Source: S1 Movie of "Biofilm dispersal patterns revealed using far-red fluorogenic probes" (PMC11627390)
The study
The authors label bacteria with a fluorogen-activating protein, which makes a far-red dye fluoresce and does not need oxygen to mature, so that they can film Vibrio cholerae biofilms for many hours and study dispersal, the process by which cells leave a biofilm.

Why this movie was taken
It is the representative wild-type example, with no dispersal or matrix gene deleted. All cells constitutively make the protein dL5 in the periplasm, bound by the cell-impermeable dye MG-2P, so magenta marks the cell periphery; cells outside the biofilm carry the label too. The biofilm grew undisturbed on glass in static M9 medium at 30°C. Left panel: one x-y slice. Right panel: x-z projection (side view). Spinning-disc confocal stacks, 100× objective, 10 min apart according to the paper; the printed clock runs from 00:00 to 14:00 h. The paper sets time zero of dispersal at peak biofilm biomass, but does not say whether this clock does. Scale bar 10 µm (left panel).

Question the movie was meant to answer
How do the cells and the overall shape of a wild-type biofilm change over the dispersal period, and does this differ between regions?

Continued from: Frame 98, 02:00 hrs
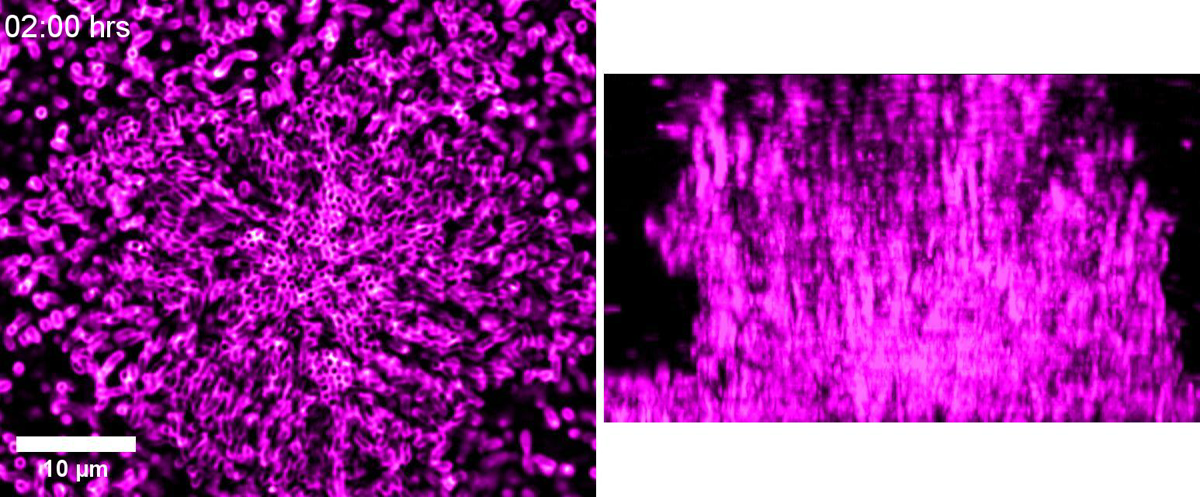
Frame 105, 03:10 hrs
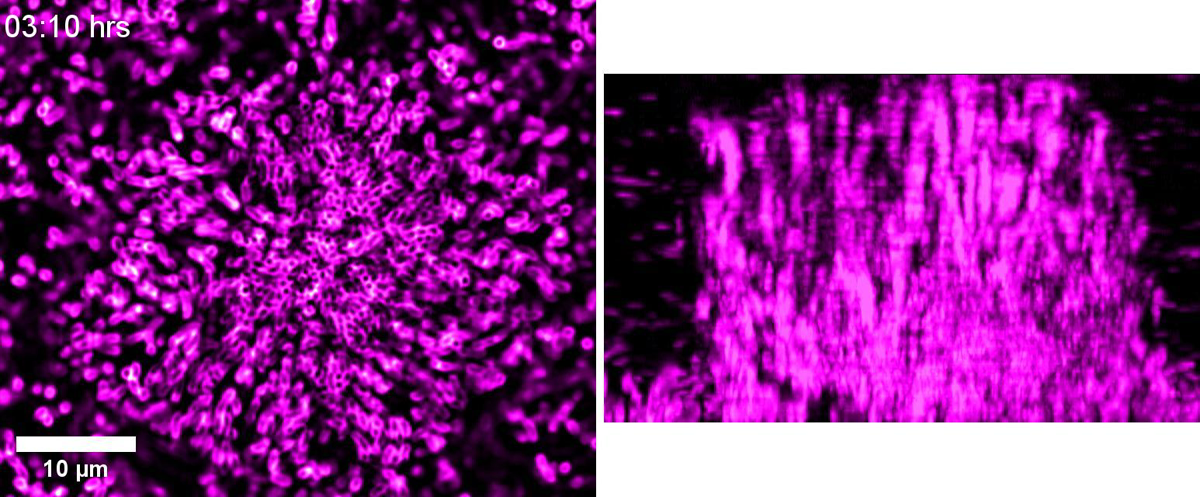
This is the replay of an interval already described, and it shows more clearly how a cell group leaves. The flank bulge probably loses cells in place rather than breaking away whole. It separates from the mound between 02:20 and 02:50 yet keeps its height and distance, so unlabelled matrix or cells at another depth probably still hold it. By 03:00 only a faint lower remnant and scattered specks remain, and by 03:10 they are gone. A final detachment between frames remains possible. Part of the separating gap may come from the mound itself drawing inward, which begins at about 02:20.

The bright column just above persists throughout as cells behind it thin, so retention differs between close neighbours. Streaks beside the mound increase most after 02:30, consistent with released cells swimming. The opposite upper shoulder, sparse at 02:00, again holds columns by 03:10. Its earlier thinning was therefore probably partly cell movement rather than permanent loss, and as the upper mound settles, cells from above the imaged volume may also come into view.

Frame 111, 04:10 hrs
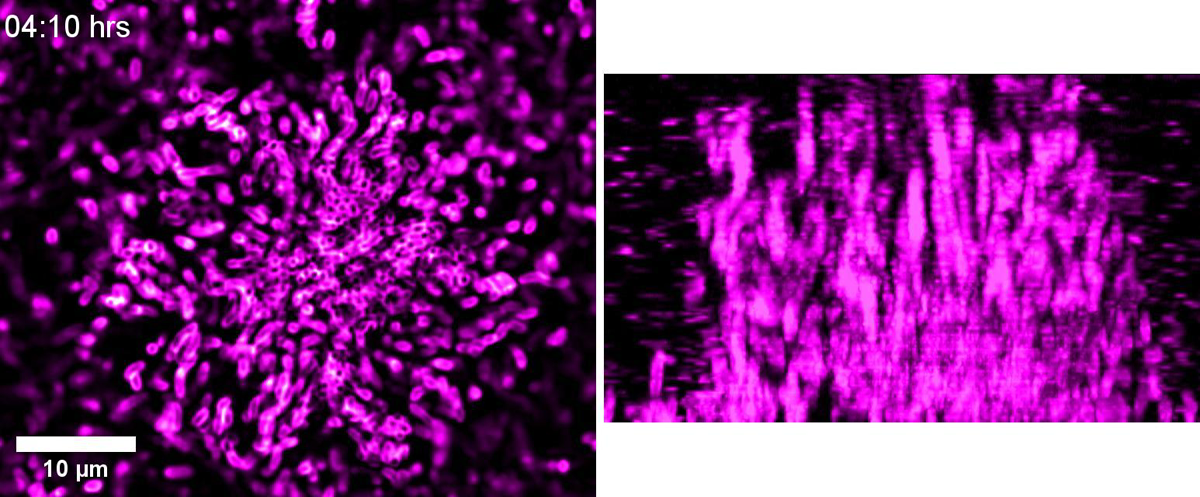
The biofilm is losing cells between neighbours that stay, so dispersal now acts as local selection within the rim. This replay shows how firmly the survivors are held: the ring-shaped outlines of one compact rim clump remain recognisable for the hour, while a few micrometres away cells thin out and the free ones differ in every frame. Residual matrix links probably fix that clump, though its cells may simply not have switched programme.

In side view, a bright outer column persists as a deep gap opens behind it, so interior cells leave before this exposed one.

Surrounding cells, many still sharply outlined at 03:10, are mostly smeared by about 03:50. Many neighbours probably became mobile then, which would fit a cue shared through the medium, although defocus could contribute. By 04:00–04:10 some files at one edge curve rather than run straight outward. The mound is still drawing inward, which could buckle them, especially once side neighbours are gone and while end-to-end links hold; cells entering from other depths could look similar.

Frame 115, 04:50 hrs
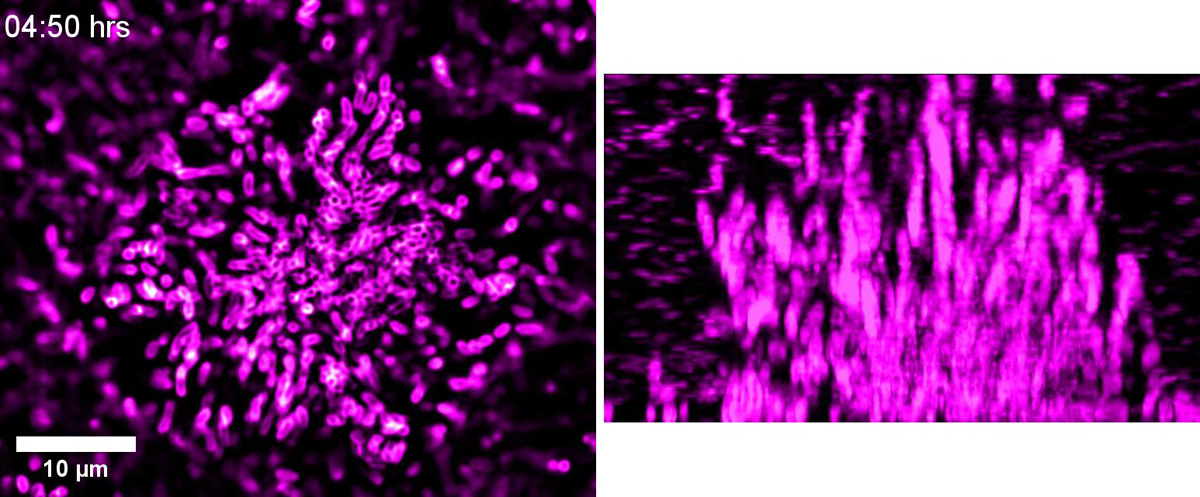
The biofilm's flank loses cells in steps, and this replay suggests that some pass through a loosely held stage before leaving. The upper flank column narrows to a strand by 04:40, and by 04:50 what remains appears as pieces offset sideways from plane to plane. My earlier note called this breaking into fragments; one or a few cells shifting or swivelling on a last tether while the stack was taken would look the same, as could passing swimmers.

Lower on that flank, cells still bridge the overhanging group and the layer on the glass at 04:40, but by 04:50 a dark gap has opened between them, leaving specks beside it. Several links may have failed together, or many cells become motile at once. The layer on the glass remains, and an upright cell on the glass just outside stays throughout, so the loss is at mid-height rather than at the surface.

At the rim in the slice, a compact clump holds its place while a touching file beside it separates into spaced cells still roughly in line, which fits end-to-end links weakening before departure, with cell shortening a possible contributor.

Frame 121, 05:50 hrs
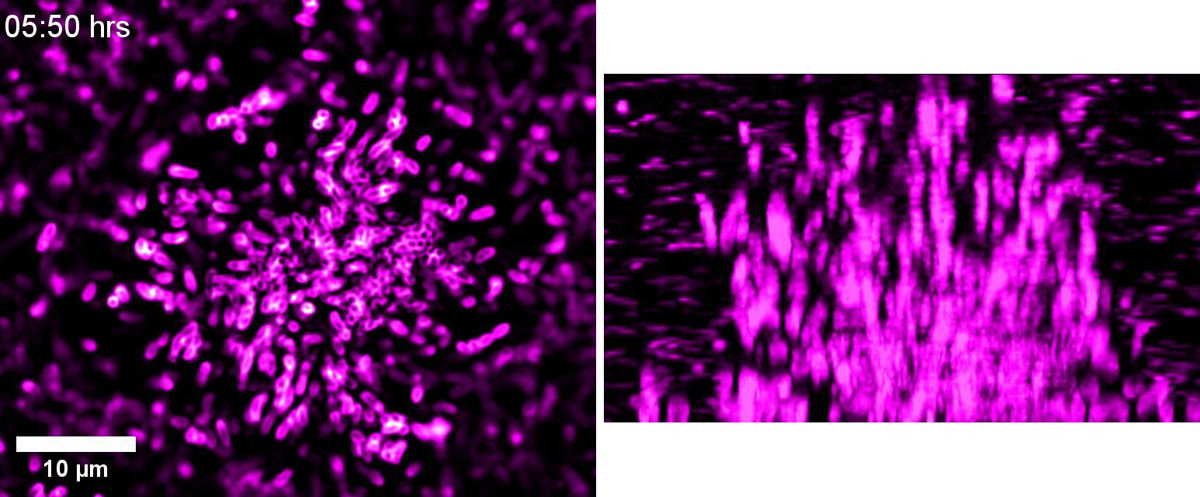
The rim breaks up cell by cell rather than along a front, and this replay suggests that even the clump's abrupt loss may be only partial. The clump holds through 05:10, and by 05:20 a single rod lies across its site, remains at 05:30 and is replaced by a smaller profile by 05:40. This weakens my earlier reading that its last links failed together: most cells probably left within ten minutes while one or two stayed, although a newcomer could have settled there.

The short chain beside it keeps its place and shape. A cell sits at its outer end at 05:40 but is gone by 05:50, so contact alone does not ensure retention; older matrix links probably hold the chain.

In side view, the overhanging cells stay while a gap opens behind them. Outside the flank, an upright cell on the glass tilts around a nearly fixed base until 05:40, perhaps pivoting on an adhesive pole.

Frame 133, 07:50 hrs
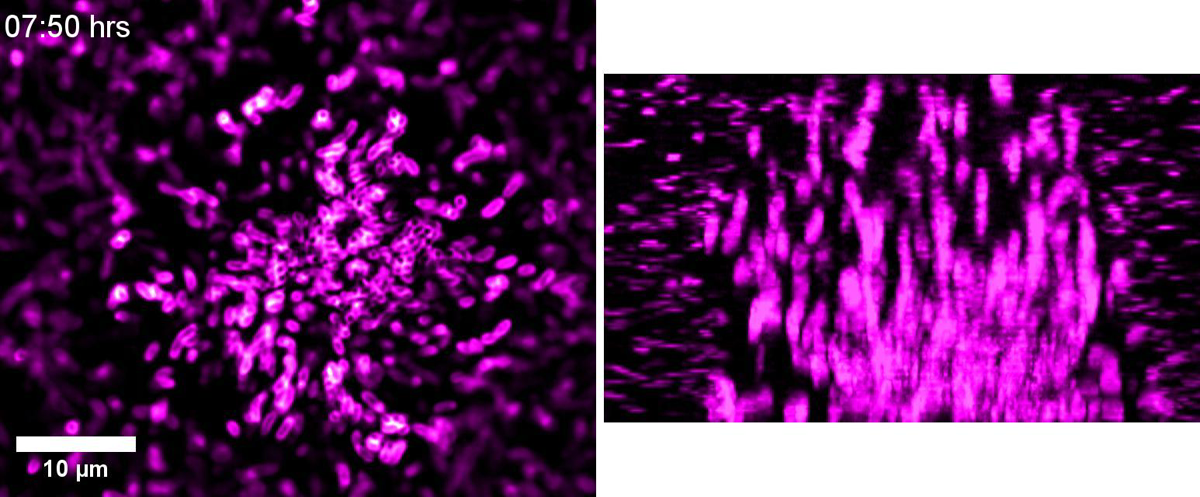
The biofilm sheds few cells over these two hours, while passing cells repeatedly join its margins without staying. The second overhanging column keeps its place throughout, but the outermost one broadens and narrows from frame to frame before ending as a short remnant. Part of its apparent persistence may therefore be visitors around one or two held cells. A neighbour beside the outer rim clump likewise disappears, reappears at 06:30 and is gone by 06:50, yet the clump and the short curved chain stay fixed. Older cells are probably embedded in residual matrix that newcomers lack.

Near the glass beside the overhang, smeared and zigzag traces appear at 06:30 and through 07:10–07:30, then largely vanish by 07:50. Cells there are probably moving slowly enough to cross several planes. *V. cholerae* elsewhere is slowed near surfaces by MSHA pili, which could explain this, as could loose tethering. Brief, local slowing thus precedes the general motility loss at 09:40 and need not share its cause.

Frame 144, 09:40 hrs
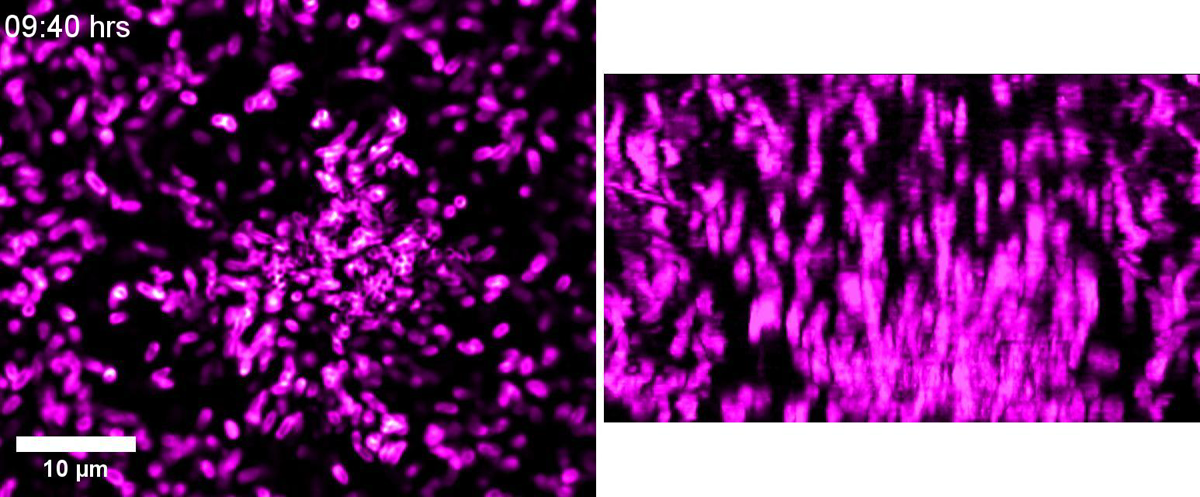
The free cells probably slow intermittently before most of them stop swimming, and this replay shows no steady decline leading up to it. Around 08:50 some cells near the glass leave thick, hazy traces, and at 09:00 many short dashes line up in slanting rows, as if single cells were caught in several successive planes. By 09:20 the fluid beside the flank again holds mostly sparse streaks. At 09:30 it is nearly empty, with a few streaks and slanting traces left, and at 09:40 wavy columns dominate. The held cells do not shift or dim through this, so the exchange of swimmers for drifters happened in the fluid alone. A shared drop in energy supply past some threshold would fit better than gradual wear, though the empty frame also leaves open that fluid moved and brought in already slowed cells. A few thin slanting lines persist at 09:40, so not all cells have stopped.

The outermost overhanging column is now a short, fixed body, joined by extra signal at 08:10 and bare again by 08:30. This supports one or two held cells with passing visitors. Cells reaching down from the larger overhang toward the layer on the glass at 08:50 are gone by 09:10, so they too were probably transient. The overhang itself stays, probably held by residual matrix.

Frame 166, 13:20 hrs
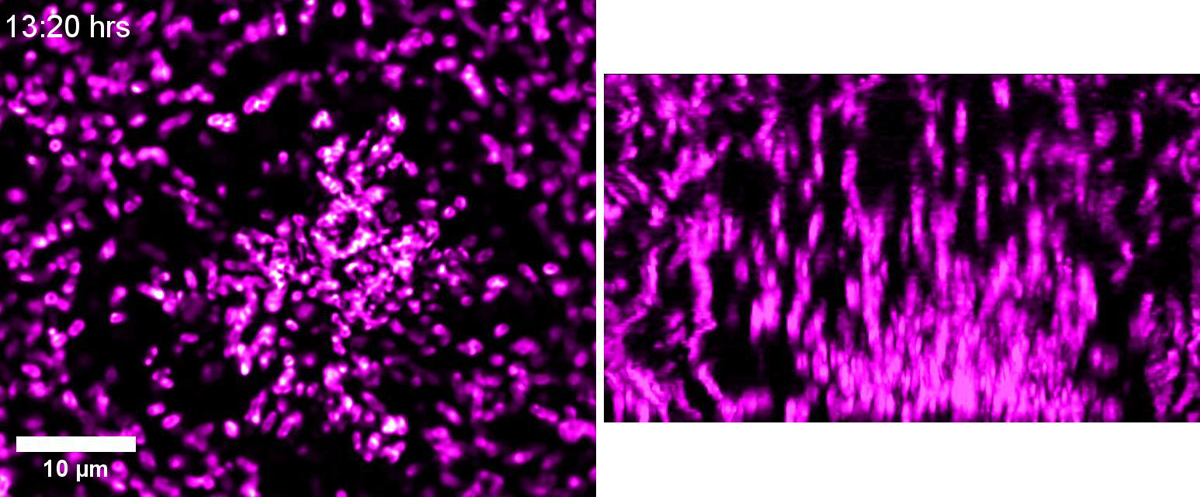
The remnant is held firmly in place while its cells shrink only slightly. Held profiles lose about 6% of their bright area by 11:00 and little afterwards, and separate free cells become about 8% shorter. A change shared by held and drifting cells fits starvation; the held cells show no shift along the optical axis, so stage drift is an unlikely cause. The upper columns narrow a little, yet several isolated upright cells above the overhang keep their positions throughout, as do cells on the glass on the opposite flank.

Free cells leave zigzags, loops and upright wavy traces, often different within one stack. Independent diffusion or weak residual swimming would fit that better than one shared current. Such traces repeatedly reach the outermost held group without dislodging it, and they rarely pass into the space beneath the larger overhang, as if something unlabelled blocks them.

The exposed cells at the spoke tips stay throughout. In the upper biofilm, however, one profile keeps its place and brightness until 11:20 and is absent from 11:30 on. Release can therefore probably continue slowly as last links fail, even with little swimming.

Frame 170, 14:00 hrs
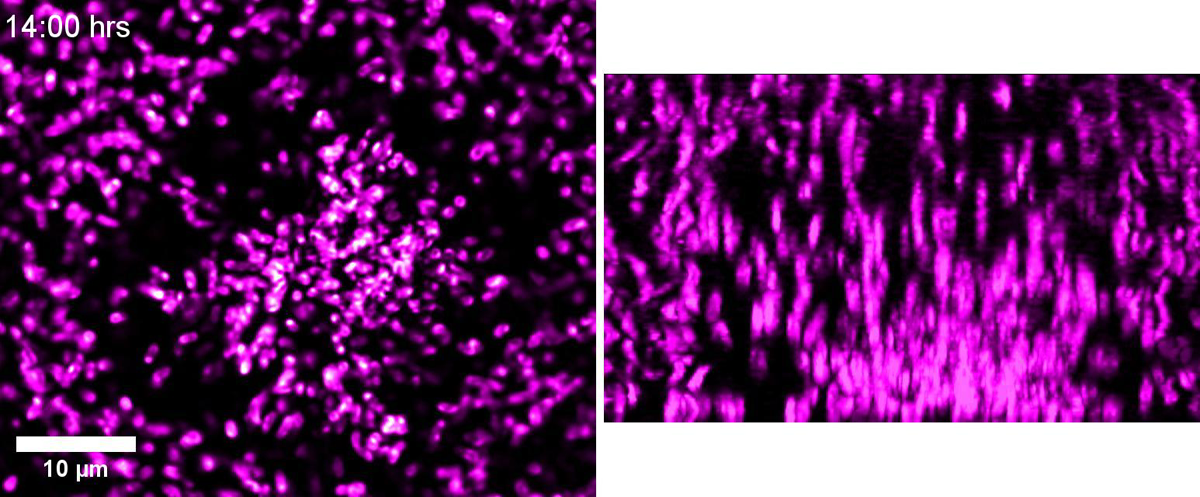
The residual biofilm is mechanically stable by the end, and even its most exposed cells are still held. Two cells side by side at one spoke tip, well separated from the rest, both keep their places to 14:00, as do other isolated cells around the remnant. Drifting cells pass close by in the same medium, so the difference probably lies in remaining matrix links.

In side view, the larger overhang keeps its place, as does a narrow column beside the outermost held group. That group repeatedly looks wider or longer as drifting cells overlap it. At 13:40 it looks serrated from plane to plane, as if a visitor were jostling beside it, yet a short fixed body remains at 13:50. Contact and weak movement therefore do not free it.

Core profiles do not visibly change over these 40 minutes, so whatever shrank the cells earlier has largely run its course.

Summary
*Vibrio cholerae* builds biofilms from cells held by a secreted matrix, chiefly VPS polysaccharide and proteins such as RbmA. In other work, starvation and high cell density lower matrix production and trigger its breakdown, freeing cells to swim (PMC7768729). Here only periplasmic dL5 is labelled, so matrix changes are inferred.

At 00:00 the biofilm is a packed mound with an upright core and outward-pointing cells. It expands until about 01:20, by roughly 7% in its upper part, while its rim and upper interior begin to loosen and streaks suggest swimming cells. From about 02:20 to 04:50 the remaining cells draw inward by 6–10% and the upper ones settle. Loss is heaviest through about 05:50: gaps cut inward, the outline becomes lobed, and cells leave singly or in small groups while some exposed neighbours stay. Net loss then slows. The surrounding fluid nearly empties at 09:30, and by 09:40 it is full of drifting rather than swimming cells. By 14:00 dispersal has nearly stalled, leaving a dense lower centre beneath a sparse scaffold of held cells, probably retained by residual matrix links.

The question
The movie answers this largely. The mound swells, compacts, becomes lobed and gapped by 04:50–05:50, and ends as a sparse scaffold over a dense base. Regions clearly differ. By 09:30, when the fluid is clear, cells fill about 95% of the lower interior as sectioned, a quarter of the upper interior and 5% of the rim of the base, from starting values near 100%, 86% and 60%. Release is not simply outside-in: the upper interior opens by 01:00–01:20, and exposed clumps outlast their neighbours. Cells separate and shrink only slightly. The movie does not show why regions differ, since matrix and gene expression are unlabelled. It follows one biofilm, in one slice near the glass and one vertical section that may cut off its top.

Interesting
1. Free cells stop sustained swimming between 09:20 and 09:40, with one nearly empty frame between. Energy or oxygen may have run out past a threshold; similar slowing in the ΔlapG, ΔrbmB and ΔcheY movies points to a culture-wide cause. I am confident of the slowing, not of its cause or of where the swimmers went. Fast single-plane tracking with oxygen and membrane-potential sensors, then adding oxygen or nutrients, would test it.

2. Drifting cells almost never enter the space among the widely spaced survivors near the glass: they fill 1% or less of it, against about 20% outside. Invisible leftover matrix could tether survivors and exclude others, as VPS does to non-producing cells elsewhere (PMC11695861). I am confident of the exclusion, not of its cause. Staining VPS and RbmA, tracking inert beads and adding matrix-degrading enzymes late would test it.

3. The biofilm expands and then compacts while losing cells, more in its upper part than at its base. Loss of internal pressure as matrix secretion ends, or contraction of the emptying network, could do this. I am confident of the movement, not of the mechanism. Tracking beads embedded in the matrix and changing medium osmolarity during dispersal would test it.

